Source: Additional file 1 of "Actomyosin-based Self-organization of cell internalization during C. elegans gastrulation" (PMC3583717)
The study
The authors film living C. elegans embryos by spinning-disc confocal microscopy and ask how surface cells get inside during gastrulation, and what the internalizing cells and their neighbours each do. Other experiments use RNAi and laser ablation.

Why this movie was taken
It is the basic description of an embryo with no stated perturbation, in one panel showing the ventral surface, starting when the endoderm begins to internalize. Red labels membranes (the strain list includes an mCherry::PH marker); green is NMY-2::GFP, non-muscle myosin. Labels in the first frame name the endodermal cells Ea and Ep, mesodermal MS cells (MSaa, MSap, MSpa, MSpp), ectodermal AB cells (ABplpa, ABplpp), D and the germline precursor P4; from these names, anterior is probably left. Images are generally maximum projections of 20 to 30 sections, 0.7 to 1 µm apart, at 20°C. The authors added white outlines and text, and playback pauses briefly at annotated events. Playback is 4.5 min of development per second; no clock is visible in the supplied frames. Scale bar 10 µm.

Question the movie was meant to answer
How do the membranes and myosin of internalizing cells and their neighbours behave over time, and where on the ventral surface?

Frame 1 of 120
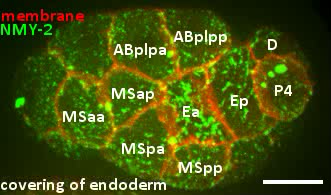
The embryo is about to take its two gut founders, Ea and Ep, inside. At this stage they still belong to the ventral surface, ringed by mesodermal precursors (MSap, MSpa, MSpp), ectodermal ABplpp, and posteriorly D and the germline precursor P4. In earlier work, Ea and Ep build an actomyosin network on their outward-facing apical cortex. Its contraction, once coupled to cell-cell contacts, shrinks the apex and draws the neighbours together over the sinking cells. NMY-2 therefore reports where contractile machinery gathers, and the membrane marker reports whether apices actually shrink. The open question is how far internalizing cells pull themselves in and how far neighbours actively spread over them.

Here the machinery is assembled but the surface is not closed. Ea carries dense, coarse NMY-2 clusters across its exposed cortex, Ep has sparser, elongated ones, and most MS and AB cells show only fine puncta. Both endodermal apices remain broad, Ea's roughly 10 µm along its longer dimension, so myosin enrichment precedes most of the constriction. Compact NMY-2 spots between the sisters MSaa and MSap, and between ABplpa and ABplpp, are probably midbody remnants of recent divisions; the large bodies in P4 are of uncertain origin and do not resemble a cortical network.

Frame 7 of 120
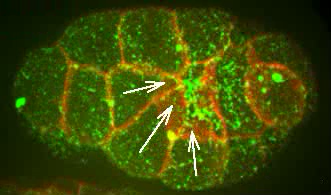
Ea's apex is now shrinking, and the mesodermal neighbours are closing in on it. MSap's pointed end has moved about 2 to 3 µm toward Ea while its border with MSaa stays nearly fixed, so MSap is stretching rather than being carried along whole. From the posterior side, P4 shifts slightly toward Ea as Ep narrows, so the surface converges from both ends.

Ea's NMY-2 thins and scatters, then regathers into dense clusters on the narrower apex, which suggests a network that repeatedly disassembles and recondenses, though few time points support this. Ep's apical myosin becomes denser and finer, so its contraction probably lags behind Ea's.

Where the authors' arrows point, MSpa and MSpp meet Ea along broad, membrane-rich, NMY-2-poor margins. These could be thin protrusions crawling over Ea, as reported for MS cells in earlier work, or slanted contacts flattened by projection. Pulling by Ea and active spreading by MS cells both remain possible.

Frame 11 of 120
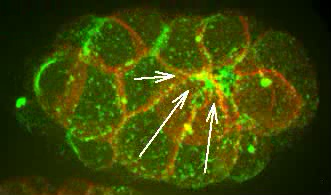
Ea has all but left the surface, and Ep is closing behind it. Ea's NMY-2 scatters, splits into two foci, then merges into one compact cluster where the MS and AB tips meet, which adds support for a network that disperses and recondenses. Ep's apex shrinks to a small, dense NMY-2 patch, and P4 has moved about 2 µm closer, so Ep is following Ea's sequence.

The MSap–MSaa border, nearly fixed before, now shifts posteriorly by about 2 µm, as does the MSpa–MSpp midbody remnant. The mesodermal cells are therefore being displaced as well as stretched, as expected if the shrinking apices pull on them. The membrane-rich MSpa and MSpp fronts still spread over the gap, so crawling is not excluded.

Separately, several AB cells abruptly round up and form NMY-2 bands, probably cytokinetic rings in a nearly synchronous AB division. This starts after most of Ea's closure, so it is unlikely to have driven it.

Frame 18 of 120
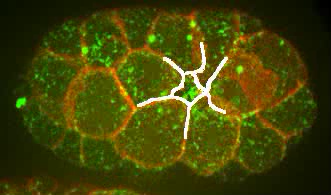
The closed surface now organises into a rosette: MSap, MSpa, MSpp, new AB daughters and P4 meet around one small spot where Ea and Ep went in. The two NMY-2 foci first merge and then fade, as if the network is dismantled once the apices are gone. The central gap does not seal, however. It widens from a slit to a polygon several micrometres across and shifts anteriorly, and a fresh NMY-2 cluster gathers inside it. That cluster could lie on a remaining Ep apex, on deeper cortex seen through projection, or on the rosette cells' inner edges.

The MS cells lose their wedge shapes and membrane-rich fronts, and MSaa, MSap, MSpa and MSpp round up together. This is probably mitotic rounding, which would withdraw their tips and help reopen the gap, though relaxed pulling fits too.

The AB bands have resolved into compact spots between smaller daughters, supporting cytokinesis. One posterior contact leaves the rosette centre in the authors' outlines, so neighbours are still exchanging.

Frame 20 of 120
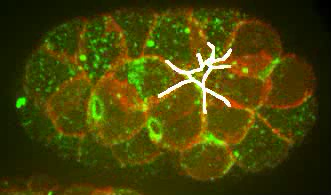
The mesodermal precursors are now dividing, which confirms that their earlier rounding was mitotic. NMY-2 first gathers as broad equatorial bands in MSaa and, probably, MSpa, which then tighten into rings seen almost end-on. MSap and MSpp follow with bands of their own, so the four divide within a short window but not in exact step. As the bands form, fine cortical puncta thin out over the MS surfaces, probably because myosin is recruited to the equator. A large posterior cell, probably D, also divides, with a band tightening between two rounded daughters.

Meanwhile the central polygon shrinks to about 2 µm and its NMY-2 cluster disperses, as expected if a residual apex constricted, though projection leaves its owner uncertain. Because the gap narrows while MS cells remain rounded, rounding alone is a weaker explanation for its reopening. The single hub then becomes a small opening and a second meeting point linked by short contacts toward the AB cells. The rosette is therefore rearranging during division rather than sealing once and staying fixed.

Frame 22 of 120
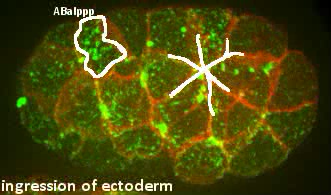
The embryo is starting a second internalization, now in the ectoderm. ABalppp, which the authors mark as ingressing, already had coarser NMY-2 than most neighbours, and its puncta now gather into larger clusters toward the middle of its exposed cortex. Its apex is still roughly 8 by 10 µm and irregular, with no clear shrinkage, so myosin again assembles before constriction, as in Ea. This suggests that ectoderm reuses the endodermal machinery, though clustering alone does not show that it pulls.

The MS divisions are finishing: the rings and bands collapse into compact, probably midbody-associated spots between daughters. Fine puncta and short NMY-2 filaments return to the MS surfaces, which supports the idea that equatorial recruitment had depleted the cortex.

At the endodermal closure site, the separate meeting points merge around a small opening, which then closes to a single six-armed vertex. NMY-2 foci persist on an adjoining MS contact. The rosette thus re-forms as division ends; contact shortening or daughters relaxing back together could each contribute.

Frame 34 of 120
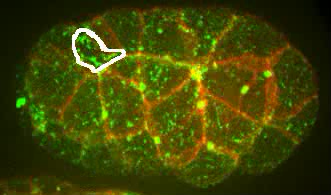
ABalppp has moved from loading its cortex with myosin to constricting. Its outlined apex loses roughly 40% of its area, mainly by narrowing from about 9 to 6 µm across the left-right direction, while its anterior edge and pointed posterior end stay nearly fixed. NMY-2 clusters come together across the narrowed apex, repeating Ea's order of enrichment before shrinkage. This fits myosin-driven constriction, though neighbour pushing is not excluded.

At the gut closure site, a short contact that had kept one arm branched collapses, and seven cells now converge where six did. NMY-2 and membrane concentrate at this hub and along adjoining contacts, several of which look straight, perhaps because they are under tension. Contact shortening is therefore likelier than passive relaxation. The hub remains imperfect: one contact still joins slightly off-centre.

A nearly continuous, NMY-2-bearing contact now links ABalppp's pointed end to the rosette, possibly coupling the two sites mechanically. The MS daughters have flattened into polygons, so their mitotic rounding is over, while compact midbody-like spots persist.

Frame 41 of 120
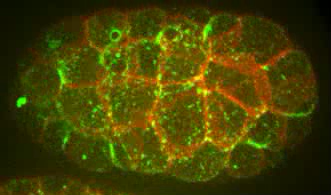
ABalppp loses its place on the surface. Its apex first narrows around dense NMY-2 clusters and its pointed posterior end, fixed earlier, draws back, as expected of myosin-driven constriction. The clusters then thin while a gap several micrometres across remains. The gap closes abruptly to a three-armed junction, marked by the authors, where neighbours meet over it. So the last step may not depend on apical myosin alone; neighbours changing shape could help cover the cell.

That step coincides with another wave of division. Peripheral cells, probably mostly AB descendants, gather NMY-2 into bands and rings; one end-on ring beside the closure shrinks sharply, as in cytokinesis. The central MS daughters show no bands, so the wave is lineage-specific. Coincidence does not show that division drives closure.

At the gut site, the seven-armed hub loses NMY-2 and separates into two meeting points joined by a short contact. The rosette is probably resolving through neighbour exchange, so its tight hub was transient. Most midbody-like spots between MS daughters also fade.

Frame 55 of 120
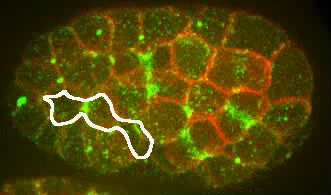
Gastrulation now enters a mesodermal phase, with anterior pharyngeal MS cells going in while they divide. The authors' outline joins paired lobes, and NMY-2 sits at the necks between them, as expected of sister cells in cytokinesis. Between successive outlines their combined exposed surface falls by nearly 40%, and the broadest lobe shrinks to a narrow strip. Unlike Ea and ABalppp, these cells show little coarse NMY-2 across their apices. Most of their visible myosin is at the division planes, so cytokinesis may help reduce the apices, although a weak apical network or neighbours spreading over them would also fit.

Before this, a second myosin-rich apex closes in the ectoderm. About 3 µm behind the ABalppp closure, NMY-2 clusters ring a gap several micrometres long that narrows to a slit and disappears as they fade. It could be a remnant of ABalppp or another AB cell, but it repeats the loading-then-closure pattern.

The wave of AB division finishes, its bands collapsing to compact spots. Central MS-region cells then round up and divide, with NMY-2 bands appearing anteriorly before broader ones form farther back. Lineages thus divide in sequence. At the gut site, the old hub has resolved into ordinary junctions, which supports neighbour exchange.

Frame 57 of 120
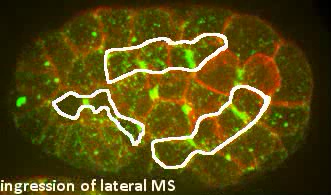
The mesodermal phase now includes lateral MS cells, in two rows flanking central cells that stay outside the outlines. The authors mark them as ingressing, but their exposed surfaces are still broad, so this looks like the start. Each row contains two dividing pairs. On one side a rounded cell without a band gains a broad NMY-2 band that then narrows, while the pair anterior to it is already furrowing; across the embryo, the bands tighten too. Division and entry thus coincide again, although cytokinesis need not drive entry. Fine NMY-2 puncta remain across several apices, most clearly in one row, so a weak apical network is still possible.

The anterior pharyngeal cells halve their remaining exposed surface: neighbours nearly meet across the strip linking their lobes, and the posterior lobe narrows to a wedge. Little dense apical NMY-2 appears, which keeps neighbour spreading plausible.

Posteriorly, the germline precursor P4, recognisable by its strong membrane label and its place behind the old gut closure site, divides on the ventral surface. Its NMY-2 band tightens between two rounded daughters, one anterior and one posterior, so the germline is still outside while mesoderm has begun to enter.

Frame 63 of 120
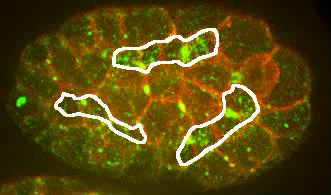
The lateral MS cells are now going in, and an apical myosin network appears as they do. Each outlined row loses roughly a third of its exposed surface. The loss is greatest in the anterior-most daughters: their outer edges draw back while the nearby division planes stay almost fixed, and on one side that daughter's broad lobe is cut by about half. Meanwhile, the fine NMY-2 puncta in several apices give way to coarser clusters, while the division bands compact. This strengthens the case for apical constriction, as in Ea and ABalppp.

The central MS cells offer a useful comparison. They too finish dividing, with bands tightening to compact spots, but their cortical puncta stay fine or fade and they keep broad surfaces. Division alone is therefore not enough for entry; apical myosin better distinguishes the ingressing cells, although neighbours may still help by spreading.

The anterior pharyngeal cells pause. Their surface widens briefly and then returns to about its starting area, so the strip between the lobes has not closed. Coarser NMY-2 clusters now appear on the posterior lobe while the anterior lobe stays relatively poor, so apical myosin may be arriving after most of the shrinkage.

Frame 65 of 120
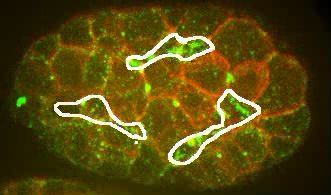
The lateral MS cells enter their fast phase. One row loses roughly half its exposed surface, its anterior pair shrinking to a small knob and thin neck, while the opposite row loses perhaps a third and pinches at its middle. NMY-2 packs into dense clusters on the remaining apices. In one posterior daughter, separate clusters realign into a bar as the compact division-plane spot fades. Entry thus continues after cytokinesis with apical myosin still concentrating, which further favours constriction over division as the driver.

The central MS cells move with the closing apices: in the pinched row, their border shifts outward by about 2 µm, more than the lateral neighbours move inward. They carry little NMY-2 there, so they are probably pulled or spreading rather than constricting.

Several posterior and anterior surface cells round up with sharp membrane outlines and fewer puncta, probably entering mitosis, though no bands are visible yet. The anterior pharyngeal cells barely change in exposed area, but NMY-2 becomes dense on the small remaining posterior lobe. Their myosin thus builds late, after most of the surface has gone, and cytokinesis need not be the only force there.

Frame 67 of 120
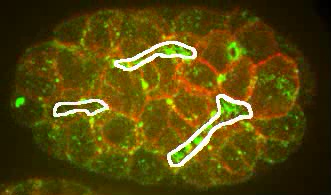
The lateral MS rows are drawn into narrow slits, so their apices now close mainly across their width. One row becomes a thin strip as its posterior end pulls in by about 2 to 3 µm. The opposite row keeps its length, but its broad posterior lobe shrinks, its NMY-2 bar spreads into a mesh, and separate foci line the neck. Dense myosin on such small apices still favours constriction. Neighbours on both flanks could be zipping together over them.

The anterior pharyngeal cells resume closure abruptly after their pause: the posterior lobe and its connecting strip disappear from the surface early in the interval, leaving one narrow anterior slit with little NMY-2. A rounded, probably mitotic neighbour now lies beside the vacated site, so cover by neighbours remains plausible here.

The posterior rounding is confirmed as mitotic in one cell, where a wide NMY-2 ring appears and tightens to a small end-on ring between daughters. A large cell at the posterior end gains coarser cortical clusters, perhaps also before division.

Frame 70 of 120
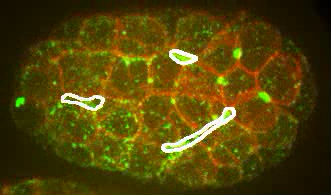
The lateral MS rows are now almost covered, and one closes by zipping. Its strip narrows and draws back from its anterior end, then falls abruptly from about 13 µm long to a 4 to 5 µm patch at the posterior end, still dense with NMY-2. Where the anterior part lay, flanking and central cells now meet along an NMY-2-bearing contact. Apical constriction probably brings these neighbours close enough to seal progressively, though myosin at the new contact could also help draw them together.

The opposite row closes differently: its broad posterior lobe collapses to a knob around concentrated NMY-2, while the rest remains a long slit. During this collapse, the large posterior cell divides, its NMY-2 band tightening to a compact bar. The adjoining daughter borders the vacated space, so its shape change may assist covering.

The anterior pharyngeal slit shrinks by at least a third, and a small NMY-2 focus becomes visible within it, either late apical myosin or the remnant of its division plane. Its rounded neighbour regains puncta without forming a band, leaving my mitotic reading of that cell unconfirmed.

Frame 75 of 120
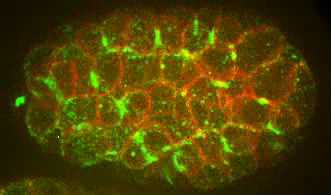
The lateral MS cells and the last anterior pharyngeal cells now leave the surface, completing the MS entries the authors outlined. The anterior pharyngeal slit shortens to a wedge and disappears first. The longer lateral slit withdraws from its anterior end, then closes from its posterior end, leaving a patch about 3 µm long before sealing. Both lateral rows therefore zip shut, so my earlier contrast between them was overstated. NMY-2 remains along the new neighbour contacts, where it could help tighten the seam.

The posterior daughter of P4 also loses most of its visible surface, from about 5 µm across to a narrow remnant, as the large cells around it close in. NMY-2 spreads from a spot into a bar on its boundary with its sister rather than over its apex. In earlier work germ cell precursors enter by a cadherin-dependent hitchhiking mechanism [PMC10016700]; this fits, but the movie does not test it.

A new division wave overlaps the final closure. Cells flanking one seam, probably AB descendants, form NMY-2 bands that tighten in near-parallel, mostly crosswise to the seam, placing daughters along it. The opposite flank and anterior cells follow, with the most obvious bands there appearing after sealing. Division is thus unlikely to have driven most of the closure. The rounded anterior neighbour also gains a band, confirming it was mitotic.

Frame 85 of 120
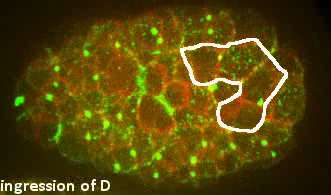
The D lineage is at the start of its entry: the authors outline four D descendants in a posterior C shape, all still broadly exposed. Compact NMY-2 spots persist on the contact within each apparent sister pair, so the large posterior cells dividing earlier were probably D daughters. Cytokinesis therefore precedes entry here. One of the four gains coarser NMY-2 puncta across its apex only at the end of the interval, while the others stay sparse. This resembles the loading seen in Ea and ABalppp, but does not yet show constriction. The C encloses a membrane-rich cell, probably the posterior P4 daughter, because the NMY-2 at the boundary between the two germline sisters persists at its anterior edge. After nearly vanishing, its outline is clearer and about 4 µm wide at the end, although projection could be showing it just beneath the D cells.

The AB division wave ends as its bands collapse to spots. NMY-2 also fades from the lateral seams, as if they need little contractile myosin once sealed. Central cells, probably MS descendants, then round up, and two broad NMY-2 bands appear late between unequal-looking daughters, though projection may exaggerate the size difference. MS division thus again follows AB division.

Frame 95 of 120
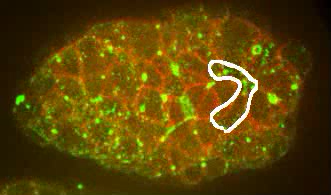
The D descendants now constrict and lose roughly three quarters of their exposed surface, turning the broad C into a thin arc. NMY-2 coarsens first in the already loaded D cell, on the embryo's left, then clusters appear in its posterior neighbour and condense at the arc's posterior bend. This repeats the loading-then-shrinking order of Ea and ABalppp. The right-hand arm of the C, poor in NMY-2, keeps a broad apex longest and then narrows quickly, so a weak network or neighbour spreading may contribute there.

Closure is lopsided: the outer and posterior margins move in by about 4 to 5 µm while the inner bend stays nearly fixed. The membrane-rich cell within the C, probably a germline daughter of P4, becomes more visible as the arc thins.

Outer neighbours follow the retreating margin as NMY-2 tightens in a ring and a compact cluster, probably cytokinesis, so their reshaping could assist covering. Centrally, the earlier MS bands compact and new ones form, extending that division wave.

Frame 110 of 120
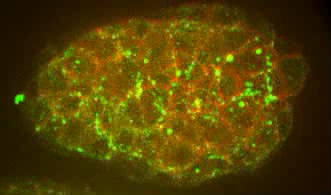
The D descendants finish leaving the surface. Their left arm and posterior bend close first, shrinking the arc to a short strip. The NMY-2-poor right arm is last to go and gains small clusters just before it disappears. Most of its surface has already gone by then, so late loading may finish the job, while a weak network or neighbours meeting over the site could account for the earlier shrinkage. Just outside the left arm, a neighbour's broad NMY-2 band forms while the arm is still open, then tightens to a spot after closure. Its cytokinesis could assist covering, but probably did not initiate constriction. The membrane-rich, probably germline, cell beside the D site stays visible, about 6 µm across.

Myosin is already assembling anew behind the D site before its last strip seals. NMY-2 lines up as a beaded chain along the posterior cell margins, and after sealing coarse clusters gather just anterior to it. This persistent pattern looks more like loading than a cytokinetic ring, so further cells, perhaps C-derived muscle precursors, may be preparing to enter; their apices show no clear constriction yet. Centrally, the MS bands have compacted and NMY-2 collects in strings, probably along contacts, which may help neighbouring cells tighten or rearrange the ventral surface.

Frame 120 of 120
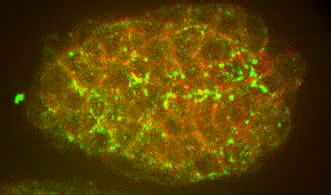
The ventral surface is closing along the midline while the posterior cells behind the D site begin to contract. The rounded, membrane-rich cell near that site, probably a germline daughter of P4, shrinks from view early on, as if neighbours finally cover it. NMY-2 that had been scattered around it and along central contacts then aligns into a beaded line, running from mid-embryo almost to the posterior chain. Cells from the two flanks, probably largely AB-derived neuroblasts, seem to meet along it, as in the known closure of the ventral cleft [PMC10016700]. Myosin there could tighten the seam, although the frames do not show whether it pulls cells together or gathers where they have met.

The posterior chain condenses into a nearly continuous cable, then shortens and breaks into coarse clusters as its margin moves anteriorly by about 2 to 3 µm. The exposed area in front narrows, which strengthens the case for loading before entry; a C-derived identity remains a guess. The movie ends with these clusters still present, so completed entry is not shown.

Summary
The embryo internalizes cells in lineage-specific rounds. In most rounds an exposed apex loads NMY-2, shrinks and is covered by neighbours. Times are frame numbers, because pauses and the unstated frame rate prevent reliable conversion to minutes.

Ea, already myosin-rich at frame 1, closes by about frame 11, with Ep following. Neighbours then meet in a rosette that reopens, re-forms and resolves (frames 18–55). ABalppp loads by 22, constricts by 34 and is covered by 41; a second NMY-2-rich ectodermal gap beside it closes by about 48. Anterior pharyngeal MS cells shrink while dividing from about 50, and lateral MS cells constrict from about 63; all are covered by 75. The germline precursor P4 divides on the surface at 56–57, and one daughter is nearly covered by 75. The D descendants load by 85, constrict by 95 and are covered by about 103. By 120, NMY-2 lines the ventral midline and clusters posteriorly, where further entry is unfinished.

AB, MS and D divisions run alongside these entries in waves. Central MS cells divide yet keep broad surfaces through the lateral entry, so division alone does not cause internalization.

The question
The movie answers the descriptive question largely, but the mechanism only partly. Entry sites span the ventral surface: central endoderm (1–11), anterior-lateral ectoderm (22–48), anterior pharyngeal and paired lateral MS rows (50–75), and posterior germline and D (69–103). Apical myosin usually gathers before or during shrinkage, most clearly in Ea, ABalppp and the lateral MS cells. D is uneven: its left and posterior cells load first, while its right arm shrinks while poor in NMY-2. The anterior pharyngeal cells also load late. Neighbours stretch, shift, exchange contacts and meet over each site, with NMY-2 on several new contacts (34, 70, 75). Membrane-rich MS fronts (7–11) suggest spreading, but projection prevents separating it from slanted contacts. The movie cannot separate pulling from neighbour spreading; that needs perturbation.

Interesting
1. The gut-closure rosette gains a seventh arm by frame 34, then loses NMY-2 and resolves by 41–55. Contractile contacts may gather neighbours temporarily, with the site of myosin shifting from apex to junctions. I am confident of the rearrangement, less so of its cause. Cutting single contacts and measuring recoil would test for tension.

2. Anterior pharyngeal cells lose about two thirds of their outlined surface (50–57) with little apical NMY-2, most of it at division planes; dense clusters appear on the small posterior lobe only at 62–65. They may depend more on cytokinesis or neighbour cover early, with myosin finishing closure. Confidence is moderate, since projection could hide a weak network. Delaying their division, or ablating neighbours, while imaging single optical sections would test this.

3. Lateral MS rows close lengthwise, and NMY-2 marks the new seams before fading (70–85). Junctional myosin may zip neighbours together, or simply gather where they meet. I am confident of the zipping, unsure of the cause. Acute local myosin inactivation, separately in neighbours and ingressing cells, would distinguish these possibilities.

